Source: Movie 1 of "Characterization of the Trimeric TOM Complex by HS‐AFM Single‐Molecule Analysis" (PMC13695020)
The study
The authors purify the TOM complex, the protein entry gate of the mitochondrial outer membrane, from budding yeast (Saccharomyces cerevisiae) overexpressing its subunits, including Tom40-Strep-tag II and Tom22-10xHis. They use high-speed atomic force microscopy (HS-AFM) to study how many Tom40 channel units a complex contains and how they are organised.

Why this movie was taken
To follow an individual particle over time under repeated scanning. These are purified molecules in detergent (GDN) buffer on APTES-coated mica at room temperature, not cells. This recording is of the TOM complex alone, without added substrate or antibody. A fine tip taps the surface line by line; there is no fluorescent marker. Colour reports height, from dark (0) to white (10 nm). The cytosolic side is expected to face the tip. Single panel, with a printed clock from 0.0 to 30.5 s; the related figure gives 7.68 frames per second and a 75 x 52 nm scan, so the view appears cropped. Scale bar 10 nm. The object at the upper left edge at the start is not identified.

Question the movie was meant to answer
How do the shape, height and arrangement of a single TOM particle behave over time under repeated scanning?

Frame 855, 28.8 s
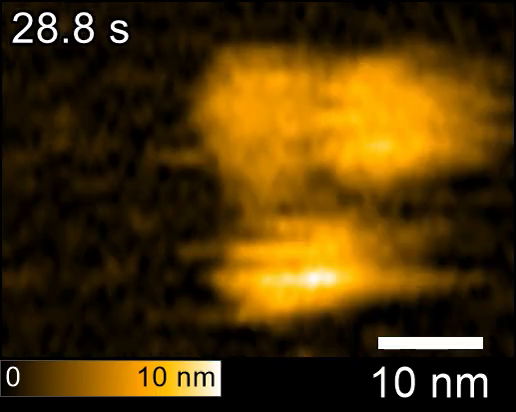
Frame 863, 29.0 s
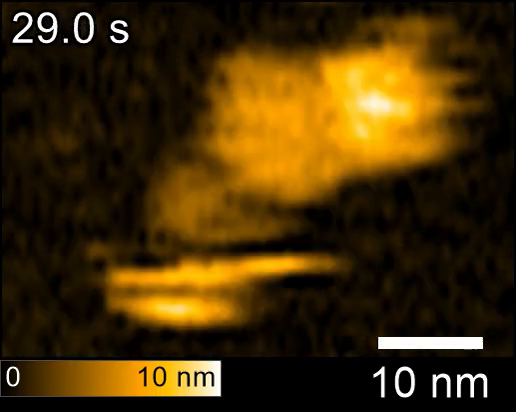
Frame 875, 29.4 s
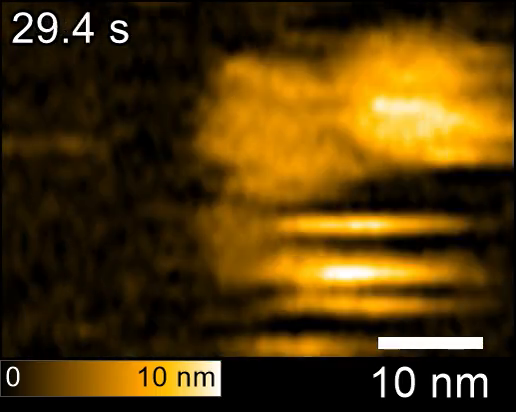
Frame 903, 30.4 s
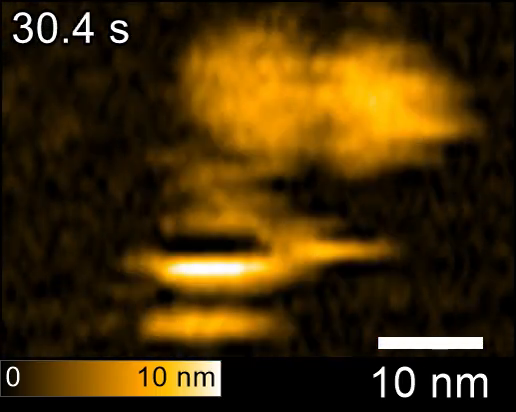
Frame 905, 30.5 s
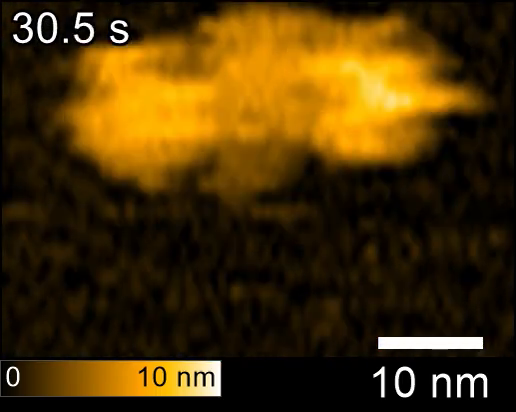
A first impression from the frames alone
A unit contacts the flattest unit on a new side, changing the triangle into a shallow arc. At 30.4 s a smeared mobile unit lies beneath the pair. At 30.5 s that place is empty and a lobe about 7 nm high abuts the flattest unit opposite the tall one, with the outer units about 22 nm apart. If it is the same unit, junctions are not fixed to one face, and both a closed triangle and an open chain are possible for three units. That would matter for how trimers and tetramers are counted from still images. Arrival of a neighbour, tip dragging, or sticking through detergent remain possible, and the recording ends before the contact can be tested.

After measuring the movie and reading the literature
Loosened TOM unit appears on partner's other side
In the last scan of the movie, the wobbling third unit of a mitochondrial import gate is gone from below its two partners and a lobe of similar size touches the far side of the flatter partner; it is probably the same unit pushed around by the tip, but this was seen in one scan of one particle.

Purified TOM complexes fall apart under the tapping AFM tip, usually into a pair and a single unit. Does the single unit attach to a new side of the pair at the end of Movie 1?

What could not be tested comes first. The arrangement appears in one scan of one particle, and frames 905-909 only repeat it. The uncropped scans and figure images were not available, the unit was not followed during its jump, and no later scan tests the contact.

The change itself is in the pixels. At 30.4 s a smeared unit lies 15-20 nm below the pair. At 30.5 s that place is bare (maximum 9.4 to 1.4 nm) and a 7.0 nm lobe abuts the left of the flat unit. The pair moved 1.3 nm. The outer units are 21.8 nm apart, at 166 degrees.

Is it the same unit? Probably, at 0.85. The lobe's volume, 776 nm3, is near the loosened unit's median of 767 nm3. Three of 39 earlier steps exceed 10 nm, and at 29.3 s a 6.9 nm streak lay left and below the flat unit. A stranger would have to arrive as the old unit left, within one scan.

Several results speak against certainty. In 0 of 40 earlier loosened scans was the left zone filled. The last step, 16.6 nm, is the largest of 40. Unit volume ranges from 539 to 914 nm3, total volume rose by 285 nm3 and the flat unit shrank, so size cannot prove identity. At 8-9 s a neighbour pressed against the flat unit, looked joined and moved off, which also shows that touching outlines need not mean a junction.

Cause is inferred: row-by-row smearing and large jumps suggest a weakly held particle pushed by the tip. A low bridge near the flat unit could be a tether, detergent or a small subunit. That junctions are not fixed to one face is not shown.

None of five other movies showed the chain in sampled frames; only Movie 2 offered a usable test. There the loose unit jumped and settled beside the pair on the same general side.

The source reports deformation, dissociation, a loosely held third unit and rare reassociation. Human cryo-EM already shows several Tom40 interfaces and paired dimers. What is left is a one-scan hint that this loosened unit can come to rest on the far side of its partner. The decisive data are the uncropped scans and any recording after 30.5 s.

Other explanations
1. A different particle arrived while the old unit left the field in the same scan (0.12). For: neighbours come and go; at 7.9-8.8 s one pressed against the upper left of the flat unit and moved off while all three lobes remained. Against: needs two coincident events; no object at the left edge in the sampled scans from 28.4 s; an intact particle should be larger (paper's mean apparent volume 1988 nm3, a check, a different volume method), so the newcomer would have to be a single-unit fragment. 
2. Imaging artefact: splice, view jump or double tip (0.03). Against: regular cadence, pair fixed; a double-tip ghost would not empty the lower site. 
Within the same-unit 0.85: 
3. A specific Tom40-Tom40 interface re-formed on a new face (about 0.08). For: centre spacing 10.8 nm resembles the retained pair's 11.2 nm. Against: abutment of detergent-coated, tip-broadened units would look the same; no dwell time. 
4. Simple abutment or micelle sticking (about 0.77). For: the paper expects separated units to be re-coated by detergent and says reassociation is rare; the neighbour at 8-9 s also looked joined.

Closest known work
Nearest: PMC13695020 (opened), the source; reports deformation, dissociation into pair and single unit, and rare reassociation. Left as new: only a one-scan relocation of the loosened unit to the far side of one partner. 
PMC8041818 (passages read): human TOM trimer with three different Tom40 interfaces and a dimer-trimer conversion model; so more than one contact face is already known; static and closed, no movement around a partner. 
PMC7522991 (passages read): human dimers associating into a parallelogram tetramer, like one reported in yeast; alternative contacts, static. 
PMC6334971 (passages read): triplet-pore TOM with a skull-like shape in Trichomonas; static. 
PMC9114391 (opening of abstract only): stop-and-go lateral diffusion of whole TOM core complexes. 
Araiso 2019, earlier HS-AFM of trimers dissociating, is cited in the source and was not opened.

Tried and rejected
Spliced or dropped segment: rejected, the same 2-frame spacing recurs throughout. Shift of the whole view: rejected, pair moves 1.3 nm while the third lobe is displaced about 16.6 nm. Volume as proof of identity: rejected, spread is 539-914 nm3 and totals vary widely. Watershed at 899 merged the pair and was not used. Movie 2 as an exact repeat: rejected, its unit returns to the same general side. First pair-shift script failed and was rerun. Fig. 2 could not be opened.

